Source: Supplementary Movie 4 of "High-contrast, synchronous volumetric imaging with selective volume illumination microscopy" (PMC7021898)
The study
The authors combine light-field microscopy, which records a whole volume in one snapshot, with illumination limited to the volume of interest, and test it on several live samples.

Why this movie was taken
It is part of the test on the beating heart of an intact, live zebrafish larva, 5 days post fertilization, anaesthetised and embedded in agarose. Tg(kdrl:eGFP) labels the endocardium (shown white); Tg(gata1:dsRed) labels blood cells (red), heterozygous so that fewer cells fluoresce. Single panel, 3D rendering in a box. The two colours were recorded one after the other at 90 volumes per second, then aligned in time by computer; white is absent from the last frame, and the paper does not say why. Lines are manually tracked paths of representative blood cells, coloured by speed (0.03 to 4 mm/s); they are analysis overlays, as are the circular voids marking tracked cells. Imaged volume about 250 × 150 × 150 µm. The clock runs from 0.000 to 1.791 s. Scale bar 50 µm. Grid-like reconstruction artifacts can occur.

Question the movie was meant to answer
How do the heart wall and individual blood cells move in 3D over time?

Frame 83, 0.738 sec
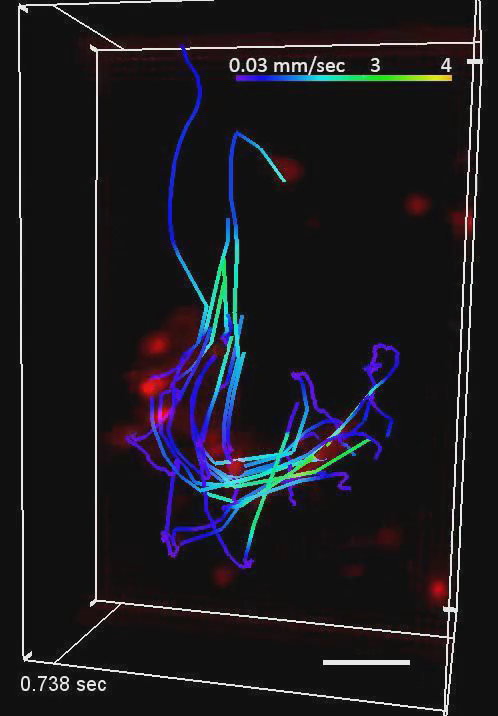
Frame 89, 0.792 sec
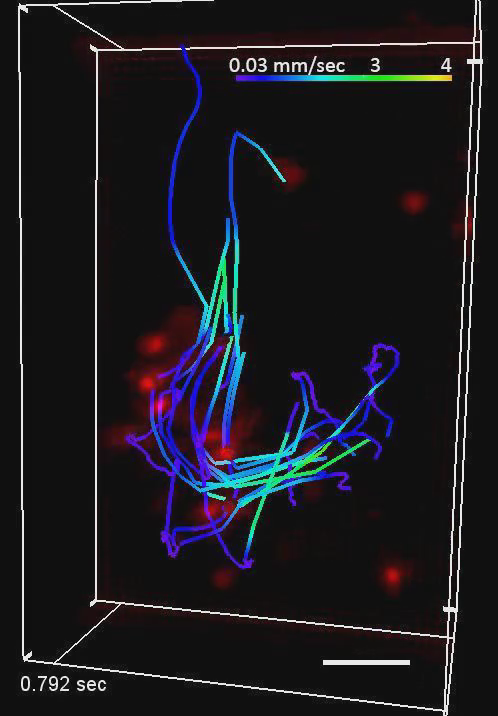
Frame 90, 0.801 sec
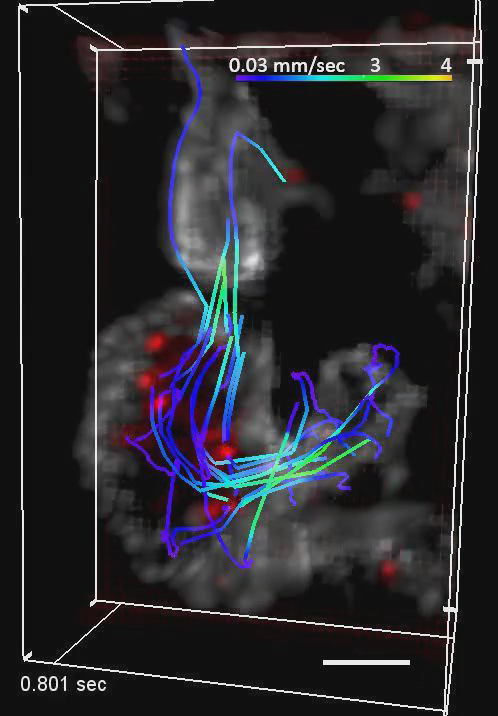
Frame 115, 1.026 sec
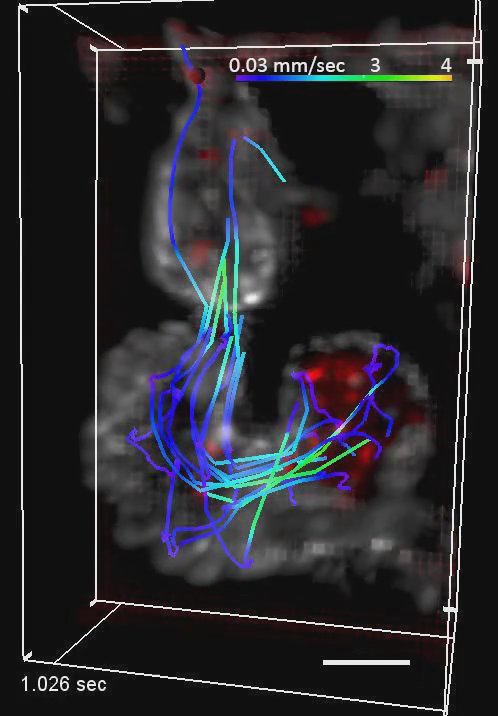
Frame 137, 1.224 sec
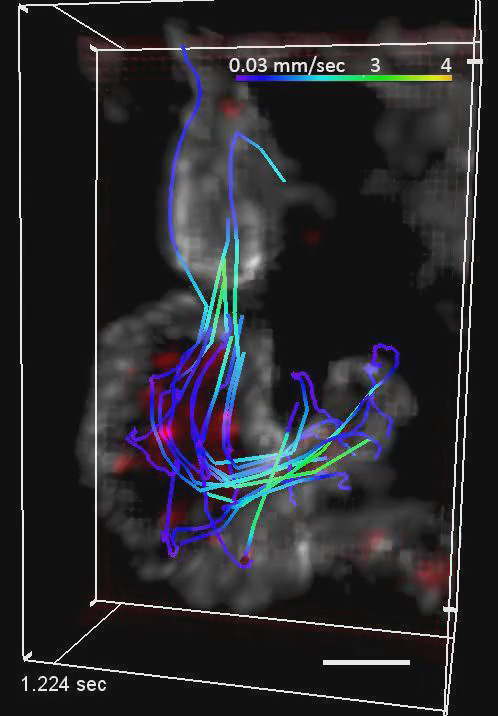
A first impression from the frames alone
Opposite cell movements inside the bulbus at the end of ejection suggest a recirculating vortex. Seen: between about 0.963 and 1.017 s a faint labelled cell in the proximal bulbus appears to move about 15 µm back toward the ventricle. Over the same interval a tracked cell on the atrial side of the bulbus moves toward the aorta by several tens of µm. The first cell then turns and leaves forward during diastole. Known: a jet entering a wider sac can separate and recirculate, and a closing valve can draw fluid back. Inference: the bulbus may hold part of each stroke in a vortex, so its output is not simply first in, first out. Recirculation there would also change shear on the developing outflow valve. Descent of the base complicates this, but most of that descent came earlier and would not move the two cells in opposite directions.

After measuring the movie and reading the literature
Backward-moving blood cell is two different cells
The blood cell that seemed to slip back toward the ventricle inside the zebrafish outflow chamber is really two cells, one leaving and one just arriving, and both move forward throughout.

What could not be tested comes first: the movie is a 2D rendering, so depth, and hence a full 3D flow map of the bulbus, is out of reach. The claim below covers one event in one fish, not all cells.

The first reader saw a labelled blood cell in the base of the bulbus arteriosus slip about 15 µm toward the ventricle between 0.963 and 1.017 s while a neighbour went on to the aorta, and inferred a vortex. That rests on the spots in frames 108 and 114 being one cell.

They are two. Cell A moves toward the aorta in 6 of 6 steps over frames 107-115. It dims in frame 109, where it is easily lost, but at 111 it is back on its line, and in that volume a second spot, B, appears just inside the base. Both are present in 4 of 4 unique volumes from 111 to 115, and a linker with no direction preference keeps them apart in 4 of 4 settings. B goes forward in 11 of 11 steps. Measuring from A at 108 to B at 114 gives 14.4 µm 'backward', the reader's number. The reader's first refutation criterion is met. B's entry from a bright valve spot at 108 is inferred.

The neighbour's forward movement is real, about 49 µm. The bulbus rim is still or rises over 107-113, though the wall was recorded in another run.

The method can see reversal: 37 of 40 injected backward spots were recovered (before full duplicate removal). Some results go against uniformly forward flow. At the main setting 4 of 106 steps and 1 of 17 tracks go backward, rising to 12 of 147 and 3 of 23 with the loosest gate. Most flagged tracks lie in the crowded fourth ejection where cells overlap. One faint spot also lingers near the base through diastole in beat 1.

Movie 7, a separate z-averaged recording, has cells that move toward the ventricle over or beside the bulbus, one turning back about 39 µm. Descending cells repeat similar lines in both its panels, and the right-hand ones pass the bulbus base, so an adjacent artery is at least as likely.

The text passages read, Fig. 3, Supplementary Fig. 7 and the supplements do not report bulbus recirculation. Real reversal would not be new in kind: PMC6779468 reports bidirectional outflow-tract flow shortening until 144 hpf.

Conclusion: an identity swap between stills. This event gives the vortex no support; a vortex elsewhere is neither shown nor excluded.

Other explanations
1) True backward step of one cell in a vortex: about 2%. For: A is faint in 109. Against: both spots coexist in 4 of 4 volumes and a backward link needs about 30 µm in 11 ms.
2) Base motion carrying a cell: about 1%. Against: both rim sides are still or rising over 107-113; caveat, the wall was recorded separately.
3) Tracking overlay taken for a cell: about 1%. The tracked-cell sphere lags the red signal by one volume (left cell: sphere y 254, 239, 219 against red 234, 219, 196 in frames 102-104), but A and B are diffuse red signal, not spheres.
4) Recirculation elsewhere in the bulbus: a separate claim, not excluded. For: 1 of 17 tracks net backward at the main setting (crowded beat 4), one faint spot lingering near the base over frames 15-37, and a turning cell in Movie 7. Against: ambiguous identity in the first, single case in the second, z-average in the third. The test needed, 3D tracking of every cell, cannot be run from a rendered movie.

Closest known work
Nearest opened: PMC6779468 (passages). Same: gata1:dsRed; kdrl:EGFP, zebrafish outflow tract; flow there is bidirectional, with reversing periods that shorten until 144 hpf, when none was seen. Different: forward/retrograde/no-flow fractions, no bulbus vortex in the passages read. What is left as new here: nothing, as the event is not real.
PMC8284633 (passages opened): light-field tracking of 81 blood cells to the outflow tract; regurgitation mentioned at 3 dpf; no bulbus recirculation in the passages read.
PMC6463151 (passages opened): modelled vortices in trabeculated ventricles; cites vortices near the chick outflow tract and in zebrafish atrium and ventricle, not bulbus.
PMC2773122 (abstract only): atrium-ventricle reversal. PMC5946799 (abstract only): 3D flow mapping at about 3 days.
PMC6542601 could not be opened. Bulbus vortices in Hove et al. 2003 are recalled from memory, unchecked.

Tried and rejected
Base descent as the cause. A first tracker with a median-subtracted red measure locked onto static overlay texture. Its stricter successor missed some duplicate frames and split A at 109/110; redone with 40 duplicates removed and four gates. A centroid rim measure was unreliable and was replaced by rim peaks. Movie 7 descending cells as support for a vortex: not assignable to the lumen. The cell turning down at frames 133-143 in Movie 4: most likely leaving by the tracked side branch, inferred.

